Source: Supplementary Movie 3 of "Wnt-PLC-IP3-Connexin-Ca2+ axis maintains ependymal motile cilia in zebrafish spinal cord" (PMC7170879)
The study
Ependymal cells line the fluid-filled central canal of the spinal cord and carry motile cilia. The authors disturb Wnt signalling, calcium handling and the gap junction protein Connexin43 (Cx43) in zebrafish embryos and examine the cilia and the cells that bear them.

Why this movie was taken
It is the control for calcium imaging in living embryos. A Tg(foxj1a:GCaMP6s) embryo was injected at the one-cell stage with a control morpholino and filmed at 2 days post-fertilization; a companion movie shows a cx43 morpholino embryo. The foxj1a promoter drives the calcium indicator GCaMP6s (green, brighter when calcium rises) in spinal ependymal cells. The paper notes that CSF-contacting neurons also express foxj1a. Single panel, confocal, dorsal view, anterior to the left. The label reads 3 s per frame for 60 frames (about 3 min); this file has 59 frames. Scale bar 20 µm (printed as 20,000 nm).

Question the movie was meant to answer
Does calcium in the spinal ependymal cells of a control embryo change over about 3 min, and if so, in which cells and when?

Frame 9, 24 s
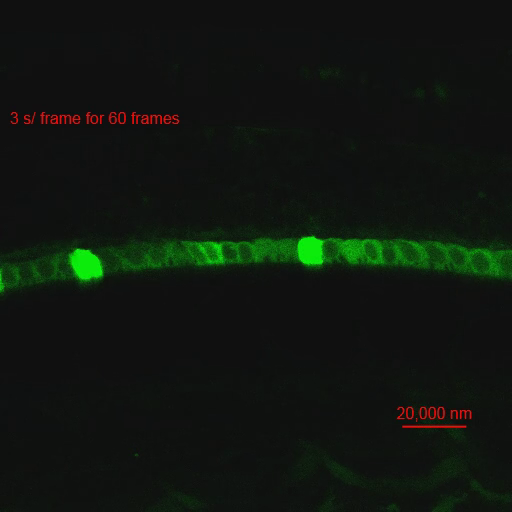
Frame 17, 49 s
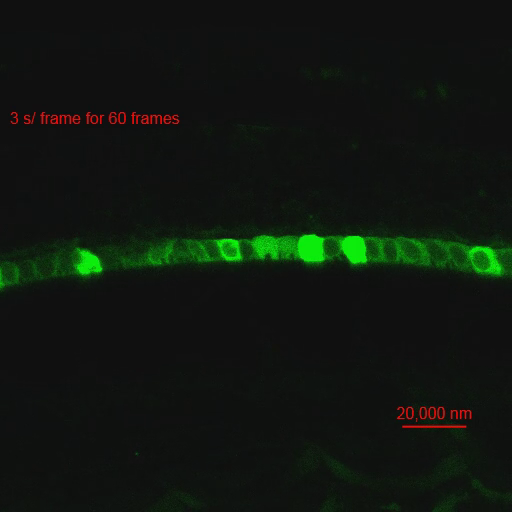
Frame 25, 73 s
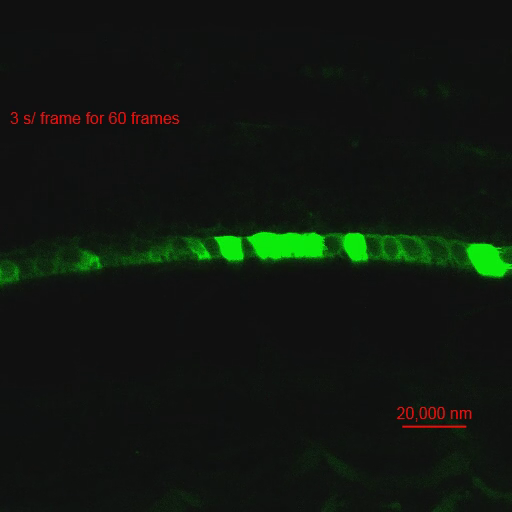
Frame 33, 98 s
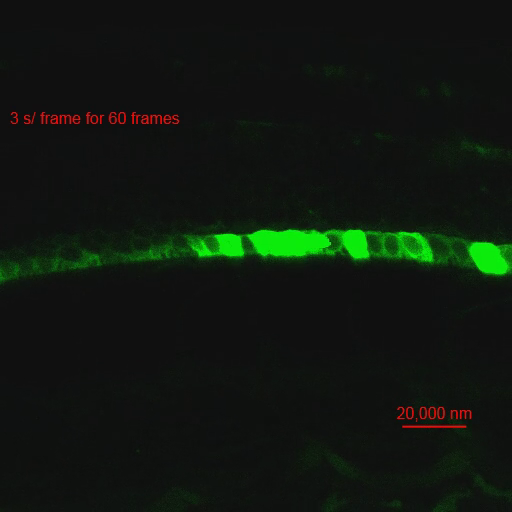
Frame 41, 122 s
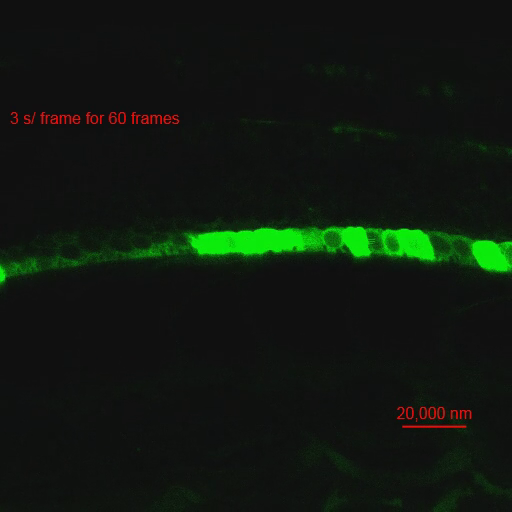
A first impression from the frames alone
The ragged overload edge may reveal a hidden two-peaked calcium signal inside the saturated plateau. Frames: a comb-like edge extends from the posterior side of the sustained cell at about 34-43 s. It is absent at 49-67 s although the cell still looks saturated, returns at about 73-104 s, and recedes before the cell dims from about 110 s. Inference: if this is detector overload, its length depends on brightness above the display limit. The roughly 100 s plateau would then hold at least two peaks with a dip between them, meaning repeated store release or oscillating entry instead of one steady rise. The second peak comes as the anterior neighbours saturate. That could be a coordinated rise, or simply more bright pixels earlier on the same scan line increasing the overload. The first peak occurs before those neighbours saturate, so the later dip is harder to explain that way.

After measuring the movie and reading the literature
Ragged cell edge is detector overload, not two peaks
A ragged fringe appears twice beside one very bright cell; the first time fits that cell's own single calcium peak, but the second time is best explained by neighbouring cells lighting up on the same scan lines, because the cell's own glow keeps falling.

One spinal ependymal cell stays clipped at the display ceiling for nearly two minutes. The reader asked whether a ragged fringe on its posterior side, which comes, goes and returns, betrays two hidden calcium peaks.

The fringe is real. It covers up to 52 px in frames 12-16, is absent in frames 17-24, and returns in frames 25-38 with up to 100 px. It is built of image rows of unequal length and points right. Of five saturated cells inspected in this movie, three show such a right-pointing fringe. Overload of the detector along the scan line is the simplest cause, but that is inferred: raw data, settings and a low-gain recording are not available.

A separate readout of the cell's brightness is the unclipped haze just below it. The haze climbs fourfold, is greatest in frames 11-15 while the first fringe forms, and falls to a third by frame 24. The first fringe therefore fits this cell's own maximum.

During the second fringe the whole-cell haze is level at 19-20. In the half of the cell away from its bright neighbour it falls smoothly through frames 22-29. An artificial second peak of 30% of the first would have turned that fall into a rise. The same measure finds above-ceiling peaks in both anterior neighbours, at frames 23 and 27, and frame 27 is where the fringe is largest. Over frames 17-40 fringe area follows the adjacent neighbour (Spearman 0.95), not the cell (-0.44). In frame 23 one neighbour's saturated rows already reach across a dim cell.

Several measurements are awkward. The near half of the cell brightens slightly in haze, as spill from the neighbour would do. Two haze readings show one-frame bumps. Haze above the cell is uninformative, since it misses the neighbours' peaks too. The neighbours' haze is lower than the level at which this cell alone had no fringe, so no shared threshold exists. Some marginal rows clipped in the neighbour do not carry over. Drift may deepen the slow decline.

The best account, for this one cell, is a single slow calcium rise and fall followed by an artefact fed by its neighbours (about 87%). A real second peak is left at 6%. Repeated store release or oscillating entry has no support here. The morphant movie, with one saturating cell and no fringe, tests nothing. The paper plots only 0, 60, 120 and 180 s, outside both bouts, and I found no discussion of saturation. The practical lesson is that ratios taken from clipped cells miss their peaks.

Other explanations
A. A real second calcium peak in this cell: about 6%. For: the fringe returns, the body stays clipped, small bumps in some haze readings, no common threshold. Against: haze in the half away from c3 falls smoothly; a 30% second peak would have reversed it. A weaker one could escape.
B. Calcium in the neighbouring dark cell or a process: about 3%. For: the fringe overlies that cell. Against: row-wise steps, same direction on 3 cells.
C. Scanner, laser or movement artefact independent of brightness: about 2%. Against: 2 of 5 saturated cells show no saturated tail while others do, and bouts differ in time. A faint comb below the clip may be present at x about 370 in frame 42.
D. Focus drift hiding a second peak: about 2%. For: the tissue drifts and thins, and part of the slow fall may come from this. Against: c2 and c3, 15-50 px away, show haze peaks at that time; neighbour thickness 25-29 px in frames 12-34.

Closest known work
Nearest: PMC7170879 (source, opened by passages and figures): same movie, reports spread between cells, no saturation, fringe or hidden peaks discussed in what I read. PMC7933192 (opened, passages): PMTs saturate at finite photon rates in laser scanning microscopy, silicon detectors recover quickly; same class of limit, no tail used as a readout. PMC8706707 (opened, passages): zebrafish cerebellar radial glia, spontaneous calcium events of about 7-13 s and gap-junction-dependent waves; different region, much shorter than the roughly 110 s clipped period here. PMC3809510 (abstract only): rat central canal ependymal cells, GABA responses. Searches found no two-peaked ependymal plateau. Left as new: nothing biological; only the reading of this one fringe as an artefact.

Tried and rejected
Haze from the saturated edge: rejected, its reference moves with brightness. Haze above the cell: rejected, it fails on c2 and c3. Saturated height (26, 20, 18 rows in frames 15, 25, 30): support only, mixes drift and thinning. Edge roughness: separates combed frames weakly. My earlier wording 'no second hump at any threshold' and 'haze above and below' was too strong and is withdrawn. Not possible here: raw files, low-gain or ratiometric refilm, detector recovery model.

